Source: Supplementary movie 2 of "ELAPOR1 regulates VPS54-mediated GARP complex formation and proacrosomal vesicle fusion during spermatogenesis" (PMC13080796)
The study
The authors delete Elapor1 only in male germ cells of mice (Elapor1 flox/-; Stra8-Cre, called Elapor1 cKO), compare them with Elapor1 flox control males, and examine the testis, the sperm and male fertility.

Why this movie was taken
It is the knockout half of a pair showing how sperm swim; Movie S1 shows Elapor1 flox control sperm and is not in this file. According to the methods, sperm were released from the cauda epididymis of the mouse into warm Tyrode's solution (37 °C) and left for 30 min before assessment; the paper does not describe the filming itself. There is one panel, a microscope view in grey tones, and no fluorescent marker or stain is mentioned, so brightness reports no particular molecule. The type of microscope contrast, magnification, frame interval and scale are not given, and no clock or scale bar is seen in the first and last frames. The file has 327 frames.

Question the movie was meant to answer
How do sperm from Elapor1 cKO males move, as individual cells and across the field?

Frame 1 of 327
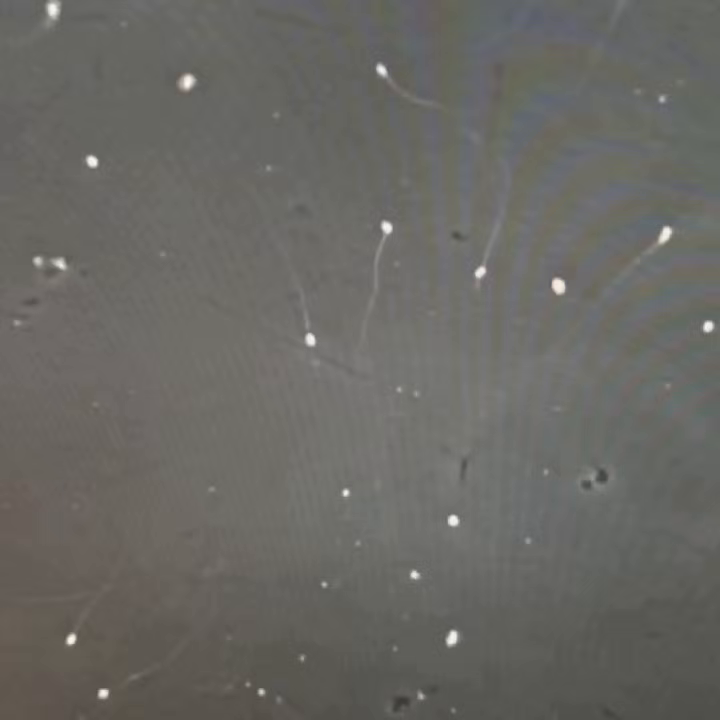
These are mature sperm from the cauda epididymis of mice whose germ cells lost Elapor1 during development, so any defect seen here was probably built in while the cells were forming in the testis. A normal mouse sperm has a hook-shaped head carrying condensed DNA and the acrosome, and a long flagellum. Dynein motors slide the flagellum's axonemal microtubules, using ATP from midpiece mitochondria and from glycolysis further along the tail. Bends travelling from base to tip push the cell forward; in control mouse sperm, release from the cauda into warm, bicarbonate-containing medium typically triggers vigorous beating. The movie asks whether the mutant flagellum can beat, and whether beating produces progress.

At this moment the sperm are sparse and point in different directions. Several have a compact head with a single thin tail, straight or gently curved and without obvious coiling. Other bright bodies show no tail: they could be detached heads, sperm with tails out of focus, or round germ cells or debris. Heads look rounded rather than hooked, but the resolution is too poor to call this a shape defect. Low density could equally reflect dilution. One still cannot separate a paralysed tail from one caught mid-beat, so motility remains open.

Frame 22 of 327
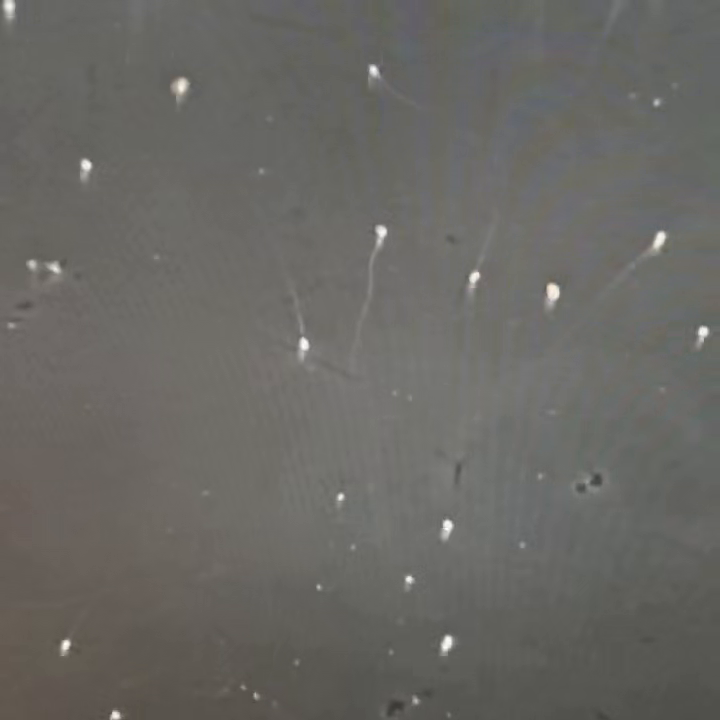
Most of these mutant sperm are not swimming. In the cells whose tails can be traced, the flagellum keeps the same straight or gently curved shape, with no bend travelling along it, and the heads keep their spacing. Their small common displacement is shared with the debris, so it is a shift of the view, and the smearing beneath heads comes from that shift.

Two sperm behave differently. One near the lower left lurches head-first away from its neighbours, falls part of the way back, then moves out again, ending about one and a half head lengths from its start. The tail segment behind its head changes slope as it does so, so its dyneins are bending the flagellum and reversing the bend, but most of the stroke is lost as thrust. The other, at the upper left, slips head-first out of view within about five frames while its neighbours stay still; a cell, possibly the same one, later appears farther along that edge. Some axonemes therefore still work.

The still tails could reflect faulty axonemes, lack of ATP, dead cells or sticking to the glass. Control samples also contain immotile sperm, so this short interval cannot assign the cause to Elapor1 loss.

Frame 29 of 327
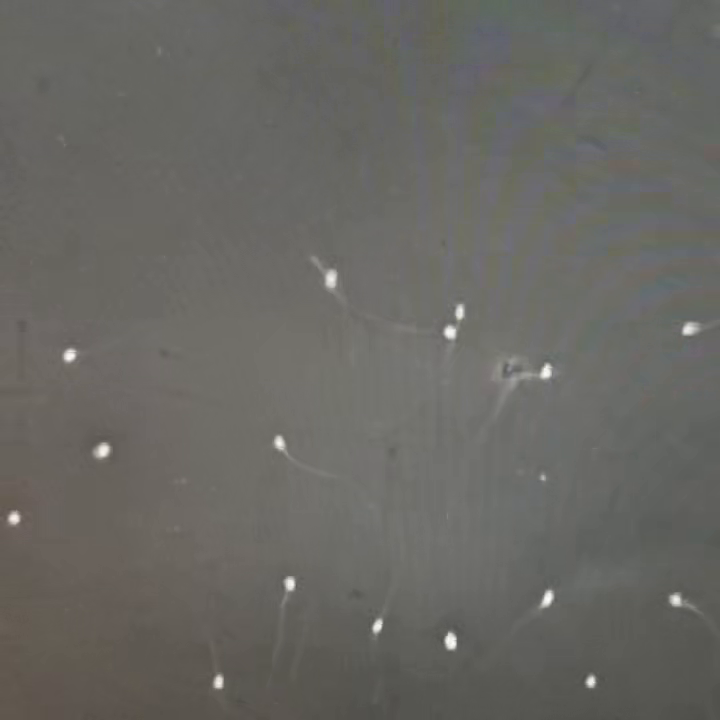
The mutant sperm show no self-propulsion here. The fast parallel displacement is a movement of the slide or camera, because sperm and debris travel together along one direction and the neighbouring heads keep their arrangement. The same cells can be recognised before and after. At least four still carry tails of nearly the same curvature and orientation relative to their neighbours. Actively beating cells would rarely all return to the same waveform at once, so these flagella are probably paralysed or barely bending, although smearing hides the tails during the move and the interval is short.

The weakly beating cell from the last note has been carried out of view, so its fate is unknown. In the newly exposed area, one sperm lies against debris and two heads sit almost in contact; adhesion could hold such cells back. Most others lie apart, so clumping does not explain the widespread stillness, though sticking to glass still could. Dead cells, too little ATP and a faulty axoneme also remain possible.

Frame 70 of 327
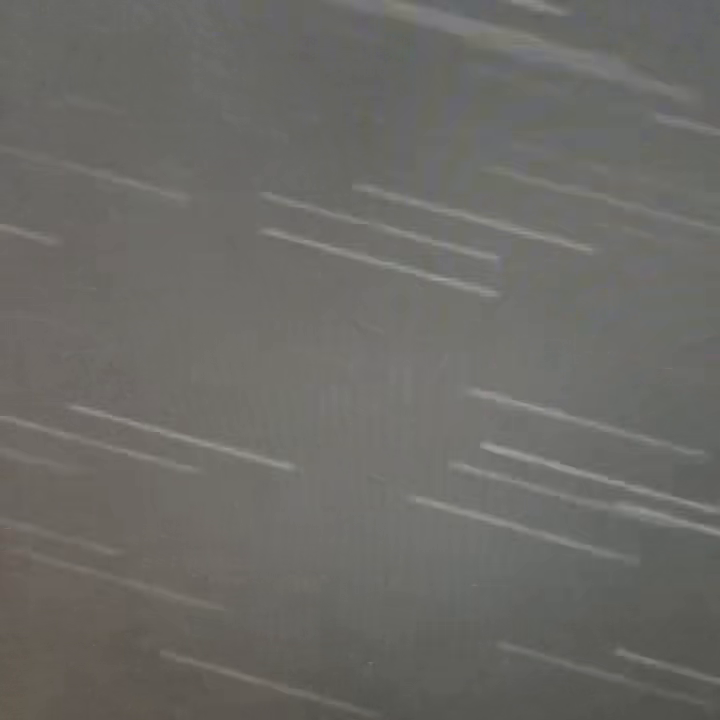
Most of these mutant sperm stay immotile through a longer, nearly steady view. Their heads keep the same spacing, and the visible tails keep their curvature with no bend travelling along them. This strengthens the case for flagella that are not beating, rather than cells caught at one phase of a beat. Both the sperm against the debris and the touching pair stay put, so adhesion remains possible there.

One cell left of centre is a modest exception. Its tail, bent just behind the head, straightens and then bows slightly again, while its head creeps a little away from the tail relative to its neighbours. A weak, slow bend made by a few active dyneins could explain this, but so could passive pivoting of a loosely attached cell. Its progress is negligible either way.

The final parallel streaks, nearly equal in length where complete, are a fast move of the slide or camera, not swimming. They say nothing about beating. Cell death, low ATP, axonemal failure and sticking to glass remain unresolved.

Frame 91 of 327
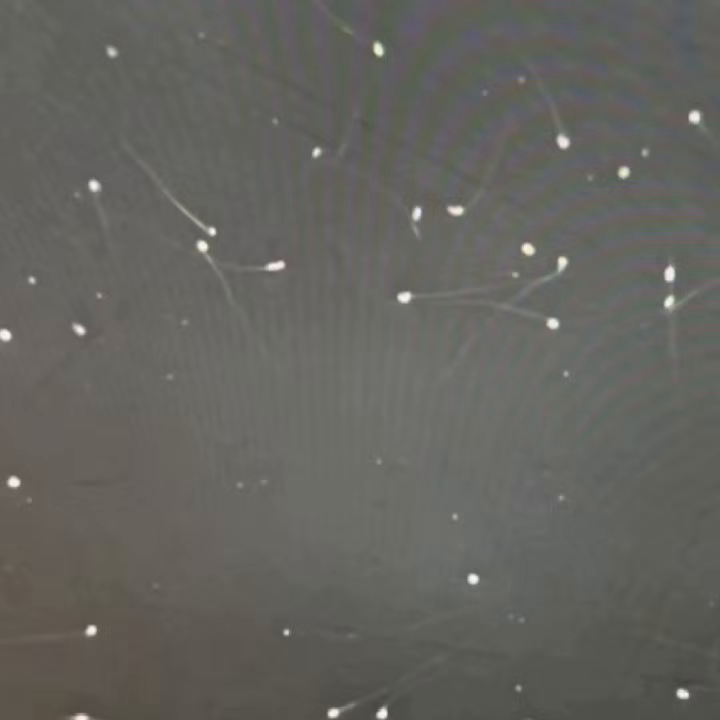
Nearly all the mutant sperm in this newly reached part of the sample are also immotile, so the stillness is not confined to the first patch. Once the slide or camera stops moving, heads hold their places relative to their neighbours apart from a slight shared drift, and the traceable tails stay straight or gently curved, with no travelling bend. Nearby specks keep their positions too, though they could be stuck to the glass.

One sperm at the upper left is an exception. As soon as the view settles, its head swings sideways by about one head length relative to the cells beside it, while they stay fixed. That is too local for slide drift, so its flagellum is probably bending, although a loosely held cell could also pivot.

Several flagella now meet or cross, including three whose tails converge between their heads. If one tail in such a group were beating strongly and touching the others, it should tug them, and none is deflected. This could be simple overlap or tails sticking together. Isolated sperm are equally still, so entanglement cannot be the general cause. The tails look full-length where visible, suggesting failed force production rather than missing flagella, but death, low ATP and surface sticking remain possible, and the steady view is brief.

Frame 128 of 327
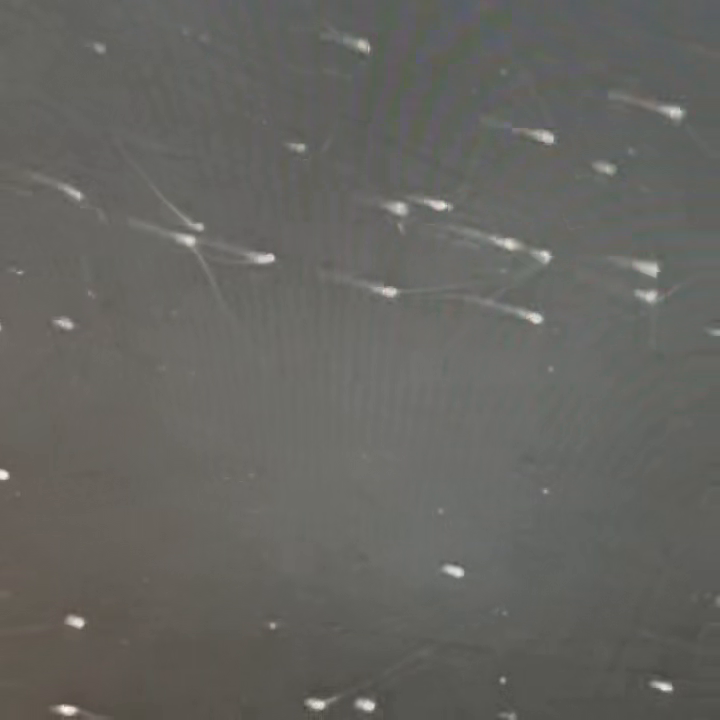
Nearly all these mutant sperm remain immotile, but the upper-left cell that had begun to pivot now moves widely without getting anywhere. Its head swings about two and a half head lengths away from its earlier position over roughly ten frames, then snaps most of the way back within about three, looking smeared during the return, while the sperm around it stay still. The bend behind its head changes with the swing. That is too large and local for slide drift or Brownian jitter, so its axonemal dyneins probably still have ATP and can bend the tail both ways. The head returning suggests weak thrust or a tail held by the glass.

The three sperm with converging tails keep their outline throughout the steady view, with no travelling bend and no tugging, so the longer view strengthens the case for inactive flagella. The moving cell shows that the medium can support some movement, but does not tell dead neighbours from axonemal failure, low ATP or sticking.

The final parallel streaks, shared by tailless bodies, come from a slide or camera move, not swimming.

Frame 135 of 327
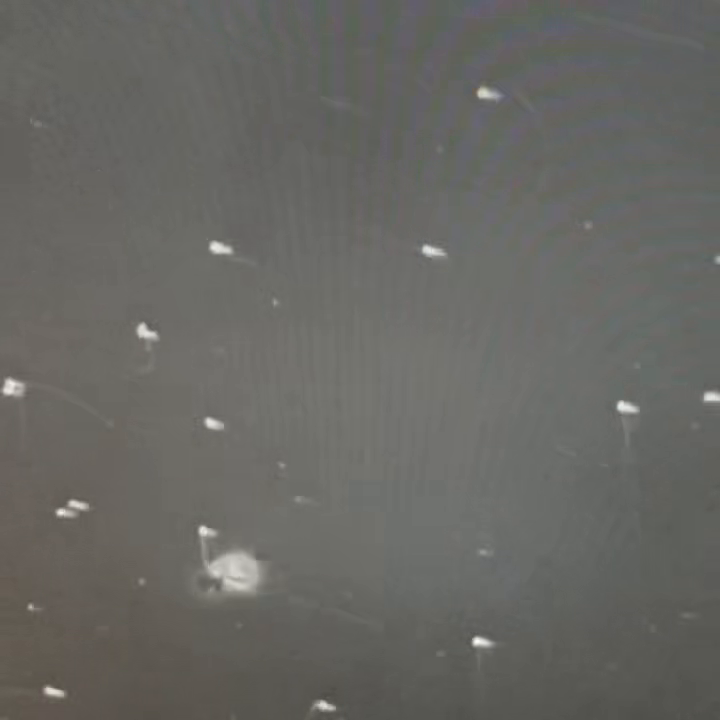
The sperm are not swimming across the field here: the slide or camera is moving, and heads, specks and a large bright body all sweep along the same line, so the streaks say nothing about beating.

The view has been carried on to a fresh patch. It holds a sperm against a large ring-edged mass, two heads almost in contact at the left edge, and a cell left of centre whose tail is bent into a hook. These resemble the sperm at debris and the touching pair of note 70, but they are other cells: the slide has kept moving in the same direction as in the move after note 70, the mass is brighter and rounder than that debris, and the surrounding heads are arranged differently. The patch is therefore an independent sample of the mutant sperm.

The sperm at the mass has its tail running into it, so adhesion or trapping could hold that cell. The mass is far larger than a sperm head and could be a shed cell, a clump or a bubble. Most other sperm lie free of it. The view has only just settled, so whether any tail here beats weakly cannot yet be judged.

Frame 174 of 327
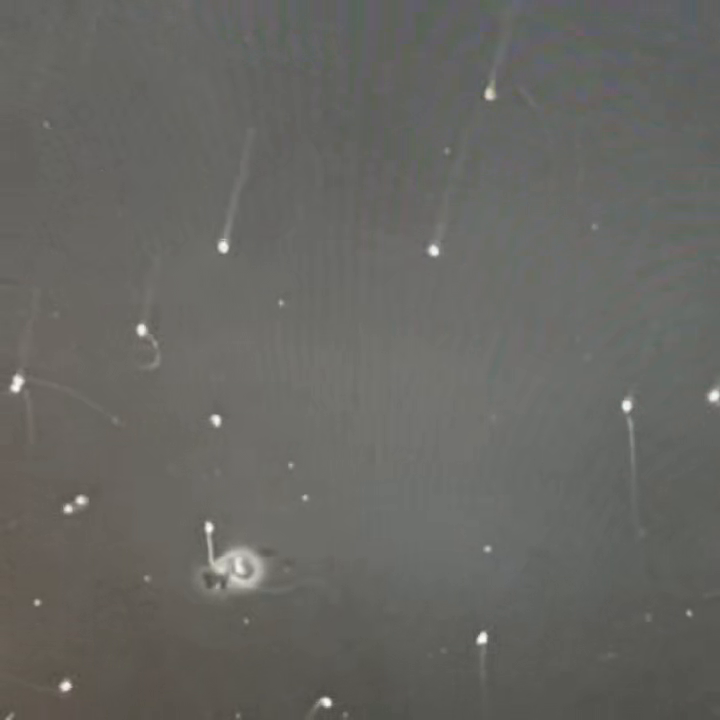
Most of these mutant sperm still make no headway, and the settled view answers most of what the last note left open. Heads and specks hold their spacing, and the long straight tail at the right and the curved tail at the upper right keep their shapes, with no bend travelling along them.

One cell near the lower left edge does move. It creeps head-first by nearly one head length relative to the specks beside it, in small steps with a quicker one midway, while the tail behind its head changes from a shallow wave to a straighter slope. Its flagellum is probably still powered, though feebly.

The cell left of centre keeps a hook-shaped tail, but the bend just behind its head deepens a little as the head shifts by a small fraction of its length. Weak dynein sliding or passive pivoting would both fit. A tail can stay curved without ATP-driven sliding, so the hook itself need not mean force is being made.

At the left edge, two heads sit together with two tails diverging, and neither tail tugs the other. Contact or sticking could restrain that pair and the sperm at the mass, but isolated cells are equally still. Cell death, low ATP, axonemal failure and adhesion to glass remain unseparated. The final parallel streaks mark another slide or camera move.

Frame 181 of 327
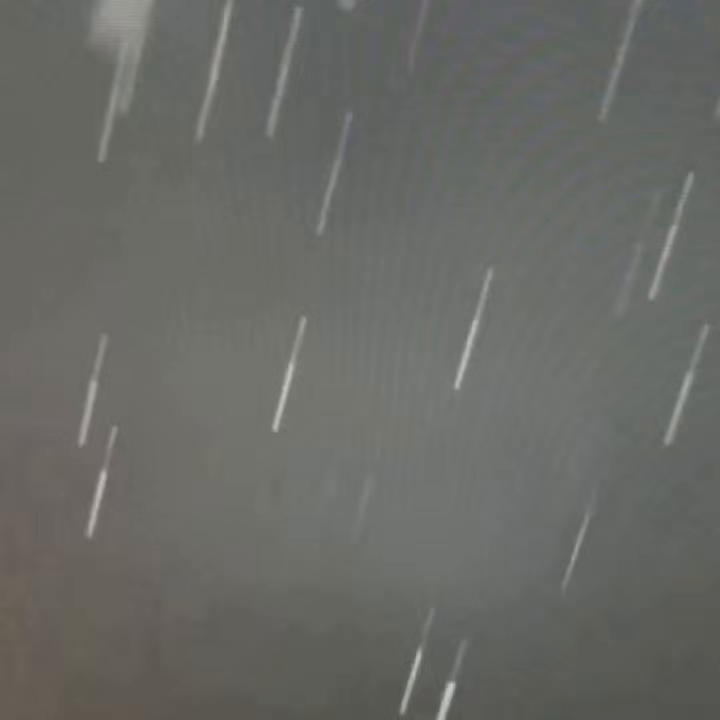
Nothing new can be said about the mutant flagella in this interval, because the sperm are being carried passively while the slide or camera moves. Heads, the large mass and a second broad, blurred body all sweep the same way, and their streaks run parallel. The shortening streaks near the end mean the move is slowing, not that cells are losing speed.

No sperm stands out with a track of its own, but this is weak evidence of immotility. Even a vigorous swimmer would add little to so fast a displacement, and the smearing hides the thin tails where axonemal bending would show.

The cells from the last patch have left the view, including the hook-tailed sperm and the one held at the mass, so their later behaviour cannot be followed. Different cells are now entering. Once the view settles, they can test whether the stillness extends to another part of the sample, or whether more twitching cells turn up.

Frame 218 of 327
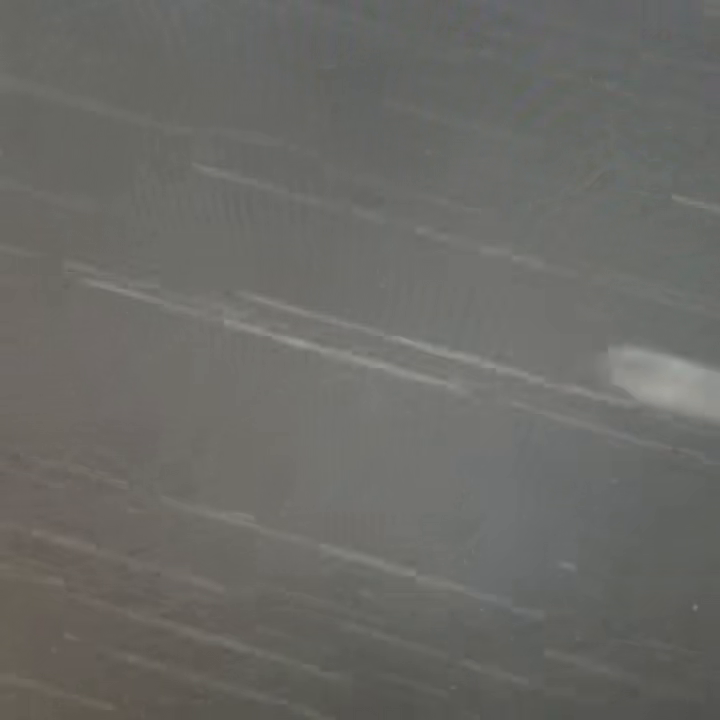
The mutant sperm in this newly settled patch are immotile too, which answers the last note: the stillness extends to another part of the sample, and no twitching cell turns up. Every head keeps its spacing apart from a slight shared drift. The traceable tails, including the long curved ones, hold their shape with no bend travelling along them, so their dyneins are probably not producing coordinated sliding.

One tail runs into a rough clump and seems to continue faintly beyond it. The clump is not shaken, so the cell may be stuck there, but it is not visibly straining to get free. At the left, a short tail curls back beside its head. This could be a coiled flagellum, from faulty assembly or osmotic swelling, or simply a tail partly out of focus.

Free-lying cells are equally still, but death, low ATP, axonemal failure and sticking to glass remain unseparated. The final streaks are another slide or camera move.

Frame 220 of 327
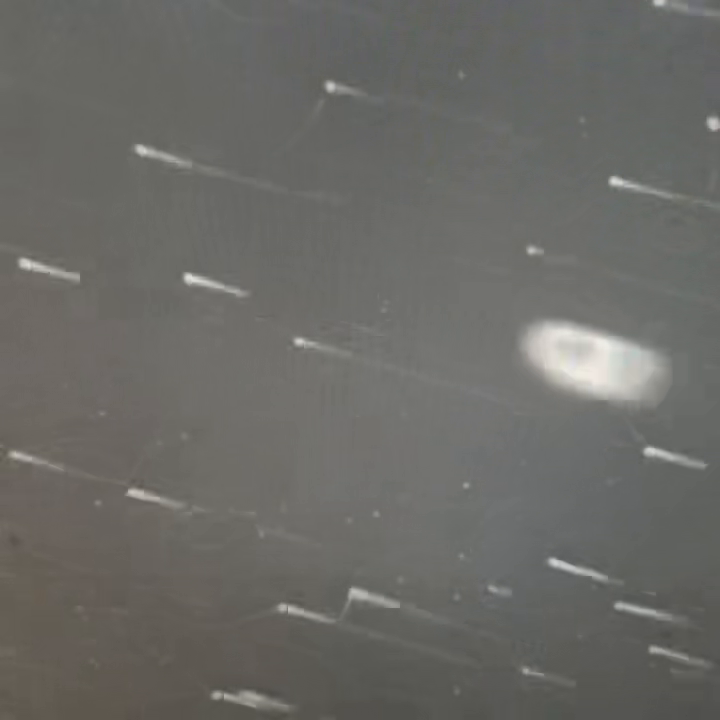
The mutant sperm are still being carried passively, and nothing in these few frames shows a flagellum beating. Heads, tailless bodies and a large bright mass shift along the same line, and their streaks shorten together as the slide or camera slows. A self-propelled cell would add its own direction or speed, but none stands out, though weak swimming could still be masked by the move.

The bright trails behind the heads are motion smear, not tails. A few real flagella probably show as thin lines at an angle to the smear: one on a sperm near the top, one running from a head toward the mass, and one between two neighbouring heads low in the view. These cells therefore seem to keep attached tails, but bending cannot be judged yet. The mass and the sperm beside it are not those of the earlier patch, because the slide has travelled well beyond that patch without turning back. The tail lying toward the mass again raises the chance that contact holds a cell, but this is a different cell.

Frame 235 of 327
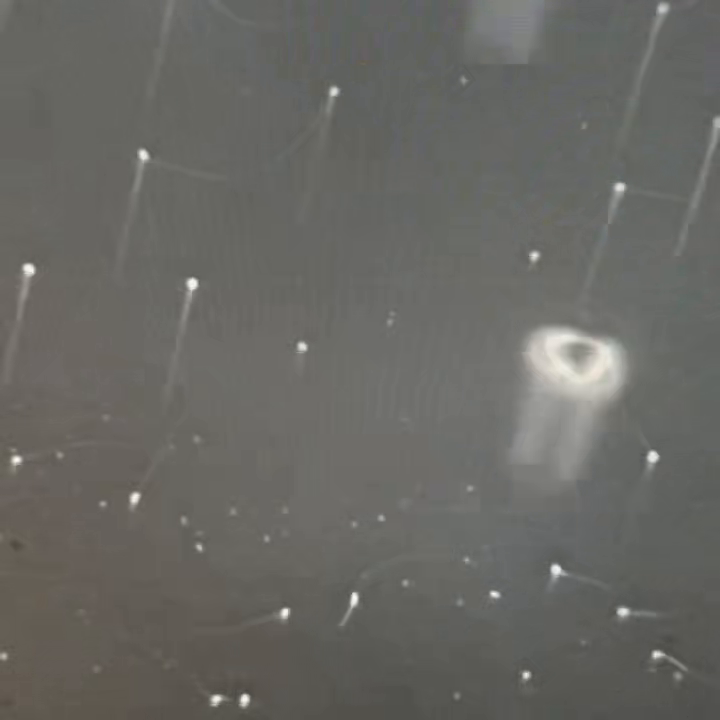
The mutant sperm stay immotile now that the view has settled, so the attached tails suspected in the last note can be judged: they are present but not beating. The curved flagella on the upper two cells, the tail pointing into the large mass and those of the lower right group keep their shapes, with no travelling bend, while heads keep their spacing. Fine specks between the cells hold their places too, so no stirring by a tail shows, though specks stuck to the glass would not reveal it.

Contact with the mass could restrain one cell, but free-lying sperm are equally still. At least three bright bodies in mid-field and at the left show no tail even when steady. They could be detached heads, other cells, or sperm with tails out of focus, so a fragile head–tail joint cannot be inferred.

Cell death, low ATP, axonemal failure and sticking remain unseparated. The late parallel streaks begin another slide or camera move.

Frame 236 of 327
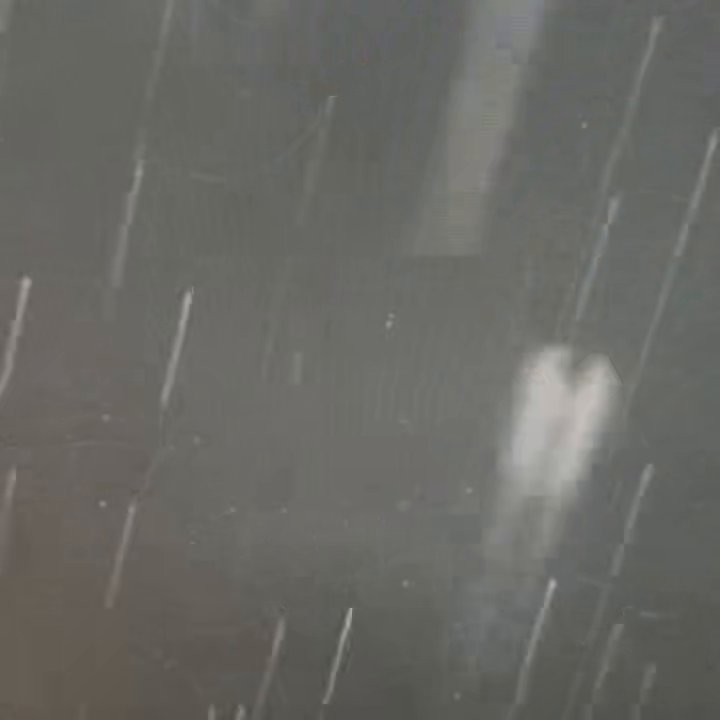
The mutant sperm are being carried passively as the slide or camera moves, so this single-frame step adds nothing about whether their flagella beat. Heads and the large mass smear along the same line, and no cell leaves a track in its own direction. Even an active swimmer would cover little distance in one frame.

The move does expose a limit on earlier evidence. Several faint tails and small specks remain where they were although the heads beside them have streaked away. An attached tail cannot stay behind like this, so these are probably leftovers of video compression; some specks could instead be dirt in the optics. The unmoving specks I cited in the last note are therefore poor evidence of unstirred fluid, and the fixed shape of the faintest tails should also count for less. The case for immotility rests mainly on heads keeping their spacing and on the brighter tails in settled views.

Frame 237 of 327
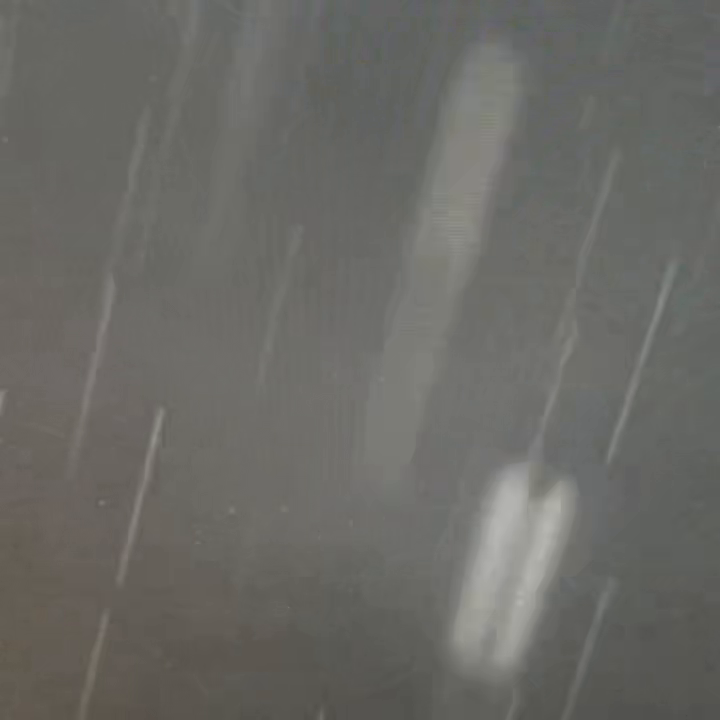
The mutant sperm are still being carried passively, and this single-frame step shows no flagellar beating. Sperm heads, the large mass and a second broad, blurred body smear along the same line, and the heads that can be matched shift by about as much as the mass. The streaks lengthen because the slide or camera is moving faster, not because any cell has begun to swim. No head departs from the shared path, but one frame is too short to exclude weak propulsion.

Most of the faint tails and several specks that lagged behind in the last frame have now vanished, which supports reading them as compression leftovers rather than flagella shed from their heads. A few specks still hold their place and are more likely dirt in the optics, though lingering compression could also explain them. The mass draws out into two parallel bands, so it probably has two bright lobes or edges; its identity remains unknown.

